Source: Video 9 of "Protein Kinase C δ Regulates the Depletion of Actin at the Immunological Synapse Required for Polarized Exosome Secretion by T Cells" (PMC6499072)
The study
The authors reduce protein kinase C delta (PKCδ) with shRNA in Jurkat cells, a human CD4+ T cell line, and test what this does to the contact (immune synapse) they form with antigen-presenting cells, and to secretory traffic.

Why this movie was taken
It compares actin in a control clone (C3, upper row) and a PKCδ-reduced clone (P5, lower row). Jurkat cells express GFP-actin (green). Raji B cells, labelled with the dye CMAC (blue), were attached to fibronectin-coated dishes and pulsed with the superantigen SEE so that T cells respond to them. Left panels: transmitted light plus CMAC. Right panels: GFP-actin plus CMAC. A white arrow, when shown, marks the synaptic contact. Widefield time-lapse, single 2D view. Each row has its own printed clock: C3 0 to 97 min, P5 0 to 80 min. Clock zero is 45 min (C3) or 30 min (P5) after the Jurkat cells were added. Contacts form asynchronously. No scale bar is visible in the frames supplied.

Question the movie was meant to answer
How is actin distributed in the T cell and at its contact with the Raji cell over time, and does this differ between the two clones?

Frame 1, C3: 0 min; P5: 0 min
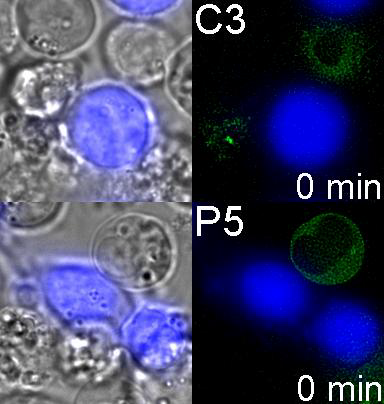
A T cell that recognises antigen on a presenting cell rebuilds its cortex into an immune synapse. Here the superantigen SEE bridges MHC class II on Raji B cells to the Jurkat T-cell receptor, and receptor signalling normally drives Arp2/3-dependent actin polymerisation at the contact. In other T-cell studies, F-actin then clears from the synapse centre and gathers at its edge, as the centrosome and secretory vesicles move toward the contact. The movie asks whether reducing PKCδ changes this actin remodelling. GFP-actin reports both monomers and filaments, so only local enrichment hints at new filaments.

Neither clone shows a polarised synapse yet. The C3 T cell is round and lies beside its Raji neighbour, with diffuse actin surrounding a dark, probably nuclear, area and no enrichment facing the Raji cell. A weaker GFP-positive object with one bright spot lies on another side of that Raji cell, among granular cells; its identity is uncertain. The P5 T cell is also round and close to, perhaps touching, a Raji cell. Its actin forms a thin, nearly continuous cortex, with more cytoplasmic signal away from the Raji cell, where the cytoplasm is thicker. Its sharper rim may reflect focus, so it is not yet a clone difference.

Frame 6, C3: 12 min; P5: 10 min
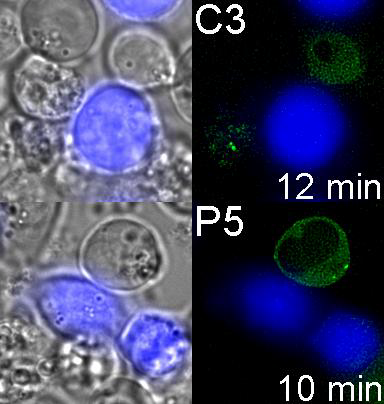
Both T cells stay beside their Raji partners without building an actin-rich synapse, so proximity alone has not yet produced lasting, directed polymerisation at either interface. The C3 T cell changes from nearly round to asymmetric, flatter toward the Raji cell and drawn out at one side, which suggests cortical remodelling or early adhesion. Its GFP-actin remains diffuse. The signal-poor area, probably nucleus, now appears smaller and lies away from the Raji cell, but its outline varies with focus, so this is not firm evidence of polarisation.

The P5 T cell shifts along its Raji partner while keeping a round, continuous actin cortex, consistent with a loose, mobile contact. Its nucleus-like region lies nearest the Raji cell, whereas granules and thicker actin-containing cytoplasm stay to the side. Actin puncta appear there briefly, fade and reappear near the cortex; they may be short-lived actin patches or vesicle-associated actin moving through focus. With contacts forming asynchronously, no PKCδ effect can be inferred yet.

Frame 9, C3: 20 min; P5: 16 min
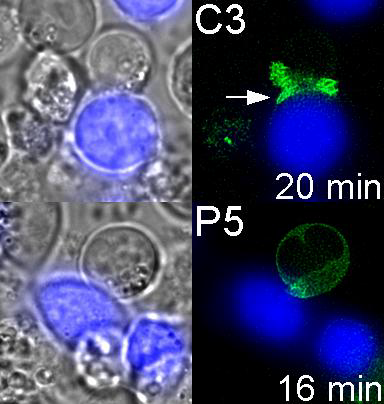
The C3 T cell has now committed to a synapse. Within one sampling step, by 17 min, GFP-actin concentrates in a thin band along the Raji surface, offset from the still-round cell body. By 20 min the body has moved over that band, so actin probably leads spreading and adhesion before the body follows. The band has thickened into bright lobes at both contact margins, and one lobe continues up the T cell's flank as an actin-rich protrusion that points away from the Raji cell. This fits superantigen-triggered TCR signalling driving branched polymerisation in a lamella that spreads around the contact. Signal between the lobes is weaker, but the body is out of focus at 17–20 min, so this section does not pass through mid-cell: the gap is not good evidence of central clearance, and the faint body does not mean actin has left it.

The P5 T cell also responds, more modestly: by 16 min a small actin patch forms at its Raji-facing edge, and its actin-containing cytoplasm and granules lie closer to that contact. The cell may be rolling or reorienting. Reduced PKCδ therefore does not prevent initial actin recruitment here, but whether this patch matures is unknown.

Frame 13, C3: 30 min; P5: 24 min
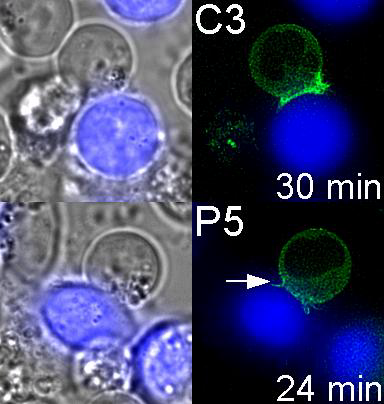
The C3 T cell now consolidates its synapse and turns its interior toward it. Its base widens and moulds to the Raji surface beneath a narrower neck, while the actin-rich flank protrusion shrinks and disappears by 25 min. With the cell outline back in focus, a continuous actin band crosses the contact, flaring at the margins, and the area of bright synaptic actin is largest around 27 min. Granules shift from the cell's flank to just behind the contact. A companion movie of this same cell identifies CD63-bearing vesicles among them: they form one cluster beside the contact at 22 min and sit directly behind it by 30 min. This is consistent with microtubule-driven polarisation, though the centrosome is unlabelled. Actin therefore gathers at the contact before the vesicle cluster is centred on it.

The P5 patch broadens by 18 min, then fails to build a comparable dense band. By 22–24 min, thin actin projections extend from both contact edges, perhaps filopodia or ruffles probing the Raji cell. Actin-containing cytoplasm and granules face the contact, with the nucleus-like region behind. Thus P5 can orient while sustaining weaker actin enrichment, possibly reflecting PKCδ loss, an earlier stage or clone variation.

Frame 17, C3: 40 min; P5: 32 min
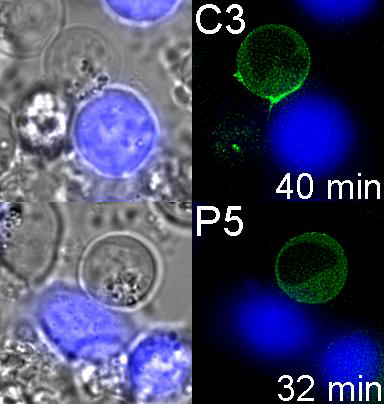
The C3 synapse shows a marginal-actin pattern, then a continuous band again as it narrows. At 32–35 min, GFP-actin concentrates in two feet gripping the Raji surface, with the interface between them about half as bright, which is how partial central clearance would look. By 37 min an unbroken band joins the margins again. The T cell's outline is slightly smaller and softer at 32–35 min and sharp at 37 min, so the gap may be a different optical section through the contact rather than clearance that opened and closed. At 37 min the foot farther from the granular neighbour also tapers away. At 40 min a thinner band remains, anchored at one bright foot trailing a fine strand, probably a retraction fibre, while a small actin spike forms on the flank. The T cell has rounded and shifted sideways, suggesting asymmetric release or repositioning. Granules stay near the interface while the bright actin area falls to less than half its 27 min peak, so polarity outlasts the peak actin response.

P5 loses its contact projections by 26 min and, apart from a small spot at 28 min, returns to a nearly even cortex. Granules and actin-containing cytoplasm still largely face the Raji cell. Its actin response was therefore weak and brief. This is not the defect other work describes in PKCδ-reduced Jurkat cells, a smaller actin-poor centre in synapses that still form (PMC11527432), so one weak contact cannot be assigned to PKCδ loss.

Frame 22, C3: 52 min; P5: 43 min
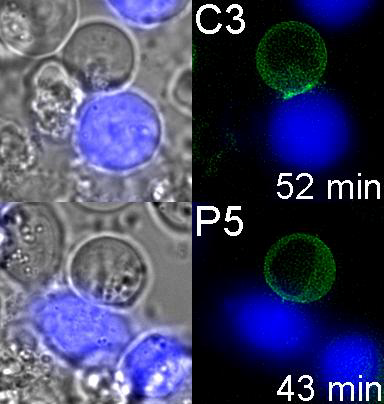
The C3 T cell keeps its synapse as a smaller, fluctuating actin contact instead of releasing the Raji cell. At 42 min GFP-actin sits in two compact clumps with dimmer signal between them, and the flank spike is out of view. The body looks about one-sixth narrower in this frame, so the section has moved off mid-cell and the gap again cannot be taken as clearance. By 45 min the area of bright actin has fallen about fourfold. A band then re-forms, first near one margin, and crosses the contact again by 52 min, with about a quarter of the bright area it had at 27 min. This suggests continued actin turnover, probably renewed by ongoing TCR signalling. CD63 vesicles in the companion movie of this cell also blur at 45–47 min, so a focus change deepens the dip. Granules stay packed behind the interface throughout, so the cell's polarity is steadier than its actin.

The P5 T cell stays beside its Raji partner with a nearly even cortex, making only tiny actin spots or projections at the contact from 39 min. Its actin-containing cytoplasm drifts toward the flank while the nucleus-like region comes to lie nearer the Raji cell, suggesting that its orientation is loosely held. This fits poor polarisation with less PKCδ, but rolling or weak superantigen engagement could look the same.

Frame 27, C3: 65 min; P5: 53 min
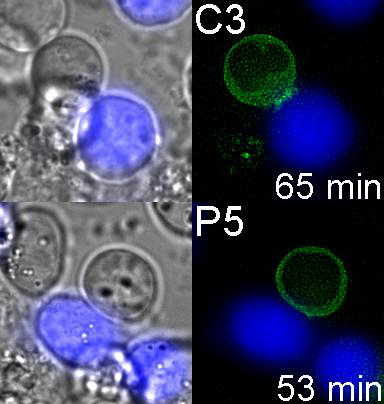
The C3 T cell keeps a small, unstable synapse and carries its polarity with it as it moves around the Raji cell. Its bright band almost vanishes at 55 min, leaving faint actin at both margins, although the cell outline stays in view. By 57 min one foot persists at the end of a short neck, and by 60 min bright actin has recovered to about its 52 min extent. It then becomes a ragged patch with short projections, which by 65 min is small and compact. This dip and recovery point to continuing actin turnover at the contact. Meanwhile the body shifts toward the granular neighbour, and granules and actin-rich cytoplasm turn with the contact and stay just behind it, with the nucleus-like region opposite. Microtubule anchoring at the synapse could explain this, and the neighbour may be pushing the cell.

P5 loses its remaining asymmetry. Its thick flank of actin-containing cytoplasm thins, leaving a nearly even cortex around a central dark area, and its granules no longer group near the Raji cell. Tiny actin spikes at 47 min stud the cortex, mostly away from the contact, so they do not look synapse-directed. P5 stays beside its partner without sustained polarity. Rotation or focus could contribute, and weaker PKCδ-dependent polarisation remains only one explanation.

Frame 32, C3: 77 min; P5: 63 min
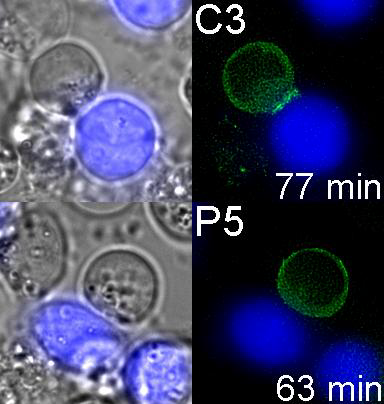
The C3 T cell renews its synapse after nearly losing it. The compact actin patch fades to a wisp by 67 min, while the far cortex stays sharp, so this loss is not simply defocus. A small projection appears at the contact margin farther from the granular neighbour by 70 min. GFP-actin brightens there at 72 min, splays into short projections at 75 min, and by 77 min forms a band across the contact again, about as large as those at 52 and 60 min but far smaller than the first spread. After the dips near 45 and 55 min, this suggests repeated, limited rounds of polymerisation, probably fed by continuing TCR signals, here with one margin acting as the seed. Granules and actin-containing cytoplasm stay behind the contact, so polarity again outlasts the dip.

P5 regains orientation: from 57 min its granules gather on the Raji-facing side, and by 63 min actin-containing cytoplasm thickens there, with the nucleus-like region opposite. The loss of asymmetry I noted at 53 min was therefore temporary. No dense actin band forms at the contact, so its interior can face the Raji cell without strong actin accumulation, though passive rolling could also explain this.

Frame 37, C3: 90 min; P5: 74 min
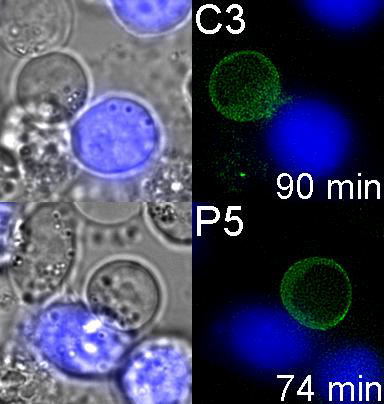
The C3 T cell loses its rebuilt synaptic band within a few minutes but stays tethered to the Raji cell. GFP-actin shifts to the margin away from the granular neighbour at 80 min, then to a patch near the opposite margin at 82 min. By 85–87 min only a short, weak projection remains there, perhaps a retraction fibre as the body shifts away from the Raji cell. At 90 min the contact carries a diffuse, splayed fan rather than a dense band. Because activity moves between margins, my idea that one margin seeds each rebuild now looks too simple. Granules and actin-rich cytoplasm still face the contact, so polarity outlasts this decline too, whether it reflects waning TCR signalling or another cycle.

P5 keeps the orientation it regained, apart from a more even rim of cytoplasm at 70 min: granules stay close to the Raji cell, and by 74 min actin-containing cytoplasm forms a thick crescent along that side and the adjoining flank, with the nucleus-like region opposite. Still no dense actin band forms, so in this cell orientation does not depend visibly on strong interface actin. The Raji partner changes shape beneath it, so passive repositioning remains possible.

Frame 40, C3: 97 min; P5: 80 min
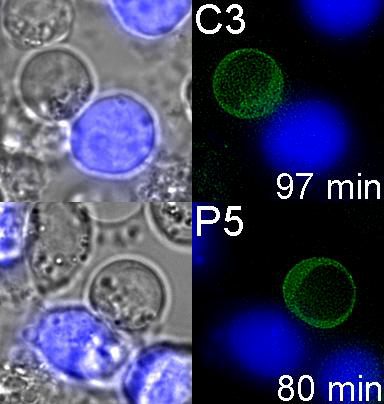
The C3 T cell lets its synaptic actin run down without a fourth rebuild by the end of the movie. The splayed fan weakens from 92 min, and by 97 min the cell is round, with only diffuse GFP-actin on its Raji-facing side. The rest of the cell keeps its GFP-actin signal, so bleaching does not explain the loss at the contact. The granular neighbour withdraws from its flank, so the rounding may partly reflect relief from crowding. Granules and actin-rich cytoplasm still face the Raji cell, so polarity again outlasts dense actin. Waning TCR signalling or a pause between cycles would both fit.

The P5 T cell still makes no dense band. Its crescent of actin-containing cytoplasm thickens and swings from the contact toward the adjoining flank by 80 min, with granules spread along both, suggesting a loosely held orientation or slow rolling.

Overall, C3 built a strong synaptic actin response with smaller rebuilds, while P5 made only a brief, weak one. Other work on these Jurkat clones links PKCδ to clearing F-actin from the synapse centre and polarising the centrosome, with contact formation itself unaffected (PMC11527432). P5's loose orientation fits that. Its weak accumulation may be cell-to-cell variation, since a fixed P5 conjugate in a companion movie has dense actin across its contact.

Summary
A Jurkat T cell that recognises superantigen on a Raji B cell normally polymerises actin at the contact, clears it centrally and turns its secretory machinery toward the partner. The C3 cell stayed beside its Raji cell without lasting local actin until 17 min, when GFP-actin gathered at the interface before the body moved over it. The contact spread through about 27–30 min as a band with flared margins. The synapse then shrank but kept fluctuating: bright actin dipped near 45, 55 and 67–70 min, returned at 52, 60 and 77 min to only about a quarter of its 27 min extent, and was diffuse by 97 min. Granules stayed behind the contact; a companion movie of this same cell shows a CD63 vesicle cluster beside the contact at 22 min, directly behind it by 30 min, and still there at 97 min.

The P5 cell formed a small actin patch at 16 min and thin projections at 22–24 min, then returned to a nearly even cortex by 26 min. Its granules and thicker cytoplasm faced the Raji cell intermittently, without a dense actin band.

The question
The movie answers partly. It shows the distribution for these two cells: C3 concentrates actin at the contact (17–42 min, then less at 52, 60 and 77 min), whereas P5 shows a modest patch for about 8 min and a mostly cortical pattern afterwards. It does not settle central clearance. C3 has two bright margins with a centre about half as bright at 32–35 min, and again at 42 min, but the band is continuous at 25–30 and 37–40 min, when the cell outline is sharpest, so the gap may come from a shifted optical section. Other work finds that PKCδ-reduced Jurkat clones still form contacts but have a smaller actin-poor centre and do not polarise the centrosome or secretory vesicles (PMC11527432, PMC7890359). In the companion 3D view of fixed cells, the C3 contact has a central gap while the P5 contact is filled with dense actin. P5's weak accumulation here may therefore be particular to this cell, and the movie does not show that PKCδ sustains synaptic actin. There is one cell per clone, contacts are asynchronous, P5 was followed for less time, and the Raji fluorescence image is renewed only every fifth frame.

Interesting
C3 actin at the contact falls and returns about three times. The 55 and 67–70 min dips are the more secure; vesicles also blur at 45–47 min, so focus deepens that one. The rest of the cell keeps its GFP-actin, so bleaching is not the cause. Pulsed TCR signalling or local actin turnover could be. Volumetric LifeAct imaging with a calcium reporter would test whether signals precede each rebuild.

C3 granules and CD63 vesicles stay behind the contact while actin fades (55, 67–70, 85–97 min). I am confident of the position, not of the mechanism; microtubule anchoring may hold it. Labelling the centrosome, then adding nocodazole or latrunculin after synapse formation, would separate the two systems.

P5 regains a Raji-facing orientation at 57–74 min without dense actin, then its cytoplasm swings toward the flank. In fixed P5 conjugates, centrosome position matched that in unpulsed controls (PMC11527432), which favours passive rolling over active polarisation; my confidence is moderate. Re-expressed PKCδ is reported to restore polarisation in such clones (PMC11527432), so centrosome tracking in live P5 cells with and without it, alongside unpulsed Raji controls, would distinguish them.

